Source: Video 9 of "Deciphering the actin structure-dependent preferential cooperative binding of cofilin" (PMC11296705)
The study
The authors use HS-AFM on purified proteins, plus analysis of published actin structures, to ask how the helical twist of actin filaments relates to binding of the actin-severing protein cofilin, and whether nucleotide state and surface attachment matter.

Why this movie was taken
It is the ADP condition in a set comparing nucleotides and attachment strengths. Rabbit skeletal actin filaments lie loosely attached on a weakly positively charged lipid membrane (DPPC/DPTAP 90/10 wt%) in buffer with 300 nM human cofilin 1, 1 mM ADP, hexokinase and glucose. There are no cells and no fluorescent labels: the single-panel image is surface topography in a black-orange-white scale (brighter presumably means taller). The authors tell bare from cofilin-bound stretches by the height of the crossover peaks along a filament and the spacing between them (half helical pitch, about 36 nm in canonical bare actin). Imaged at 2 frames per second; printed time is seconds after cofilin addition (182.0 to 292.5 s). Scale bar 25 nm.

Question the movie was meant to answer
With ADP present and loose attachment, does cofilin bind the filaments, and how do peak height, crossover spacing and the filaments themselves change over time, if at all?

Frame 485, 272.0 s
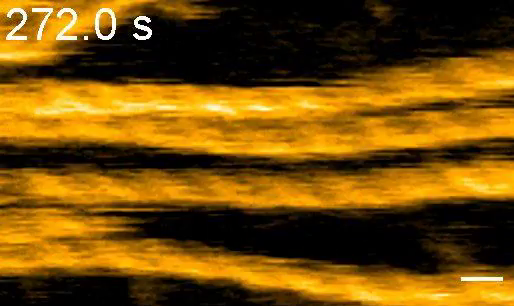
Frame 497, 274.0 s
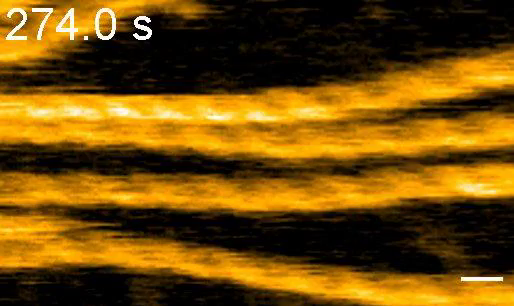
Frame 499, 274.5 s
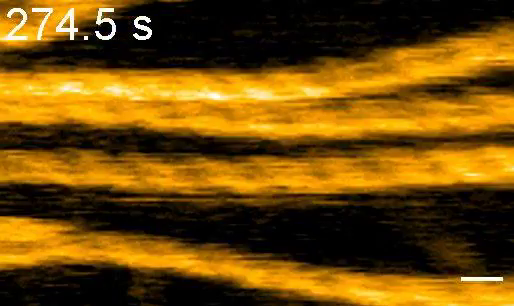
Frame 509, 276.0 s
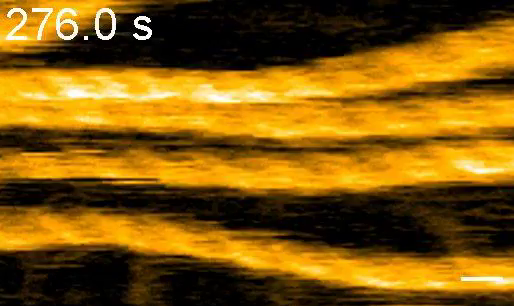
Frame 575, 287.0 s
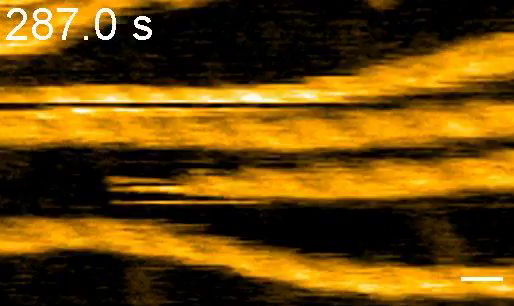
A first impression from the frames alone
The upper middle filament slides lengthwise out, back and out again, in steps near one and two half pitches. Frames: its end is about 28 nm inside the view at 276.5 s, reaches the edge again at 277-279.5 s, then lies about 60 nm inside from 280 s; the tall crest at the opposite side leaves and returns in step. Moves of about 37 and 67 nm approximate one and two canonical half pitches. Inference: the helix may re-seat in register with the membrane or a neighbouring filament, a ratchet-like energy landscape. Reversible motion argues against pure subunit loss. It also shows that a tall crest travels with the filament and so is not a membrane bump.

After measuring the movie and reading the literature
Loose actin filament may jump lengthwise and back
In one filament, the free end came into view, left within half a second and came in again while its helical bumps kept their places; a lengthwise jump of about one helical repeat fits one scan, but three moves in one filament cannot prove it.

First, what counts against the claim. There are three end changes in one filament, and only one scan favours a slide of about one half pitch. A second filament with a visible end did not move in half-pitch steps. The first reader's proposed test, clustering of step sizes, cannot be done with so few moves.

The end behaviour itself is real. Late in the movie the upper filament of the middle bundle shows a free left end. At 276.5 s a clean end lies about 28 nm inside the image; from 277 to 279.5 s most of the filament again reaches the border; from 280 s the end sits about 60 nm inside. A mark on the membrane hardly moves, so the image as a whole did not shift. Because the outer position is off-screen, the claimed 37 and 67 nm moves cannot be measured. The two visible positions differ by 31 nm, not clearly a half pitch.

The crests along the middle of the filament stay within about 3 nm, at a period of 36.6 nm. That fits no sliding, sliding by whole half pitches, or screw-like sliding. The only landmark is a tall crest, perhaps a cofilin patch, near the right border. It is clearly lost from 280 s (1.33±0.10 before, 1.10±0.07 after), but at 276.5 s its value only equals the lowest of 30 other scans. Matching whole height profiles returned zero displacement in 18 of 18 controls and 39 nm at 276.5 s. The later state could not be assigned to zero, one or two half pitches; without the tall crest it favoured zero. The 276.5 s scan and the later state also matched at zero shift. I did not repeat the 276.5 s match without the tall crest.

I lean to reversible lengthwise sliding, at about 55%. The main rival is a free end that flicks away from the tip: scan lines with the end missing occur just before both inward changes. Subunit loss cannot explain the return. What drives the motion, whether tip, heat, membrane or neighbour, is untested.

Five other movies gave no clear repeat by eye, with few free ends and no tracking. The paper uses this movie in Figure 8C for crest height and spacing up to about 230 s and, in what I read, does not describe the motion. The nearest opened earlier paper, PMC4337605, covers cofilin clusters and severing. Seven searches found no report of half-pitch hopping of bare actin. A wider view with both ends visible would settle it.

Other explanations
1. Intermittent imaging or sideways flick of a free end. FOR: mid-filament crests do not move; late profile without the tall crest prefers zero shift; scan lines with the end missing in f509, f529 and f533-553. AGAINST: f511 has a clean edge in all 20 rows, and the tall crest about 250 nm away changes too. About 30%.
2. Screw motion (slide plus rotation), which keeps the comb fixed at any distance. FOR: stationary comb with a 31 nm end difference, which is not a whole half pitch. AGAINST: nothing decisive. About 20%, counted within slide; not separately testable here.
3. Tip dragging as the force. FOR: fast-scan streaks run almost along the filament. AGAINST: none available; no trace/retrace or force series. Untested; compatible with sliding.
4. Subunit loss or severing plus cofilin loss at the tall crest. FOR: fits f533 onward with a fixed comb. AGAINST: cannot explain the return at f515, and needs two coincident events. About 10-15%.
5. Membrane bump making the tall crest. AGAINST as sole cause: the smudge stays while the crest goes.
6. Drift or splice: unlikely for f509-559.

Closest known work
Nearest opened: PMC4337605 (passages only), HS-AFM of actin with cofilin by the same group. Same: method, proteins, clusters, severing near cluster boundaries. Different: the passages returned do not report lengthwise motion; the paper was not read in full. PMC11296705 (opened): same movie; reports cofilin clusters and pitch, not translation. Left as new after both: only that one loose filament's end leaves and re-enters with crests unmoved.
Search results only, not opened: PMC9355349 (ezrin sliding anchor on F-actin); PMC10646037 (myosin-driven rotation of gliding actin on membrane); PMC12402178 and PMC8319318 (anillin and actin); PMC4560778 (DNA origami mobile on an electrostatically coated bilayer, HS-AFM). From memory, not found or opened: work on friction between actin filaments in bundles.

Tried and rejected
Comb phase alone cannot detect whole-half-pitch moves, so a whole-profile lag with controls was used. The row-level end positions for f533-595 peak at 90-110 px and spread to 250 px; a minor cluster near 180 px comes largely from upper-edge rows, so it is not evidence of steps. A second filament in the same movie went against the idea: the lower middle filament's end sits near 475-490 px, drops to about 315 px between f433 and f437 (roughly 97 nm, about 2.6 half pitches), then wanders by about 10-25 px (6-15 nm) with reversals. Not done: end tracking in Videos 8 and 5; f511 lag without the tall crest; comparison with a cofilin-shortened pitch. My first version cited a malformed paper number; it is removed.

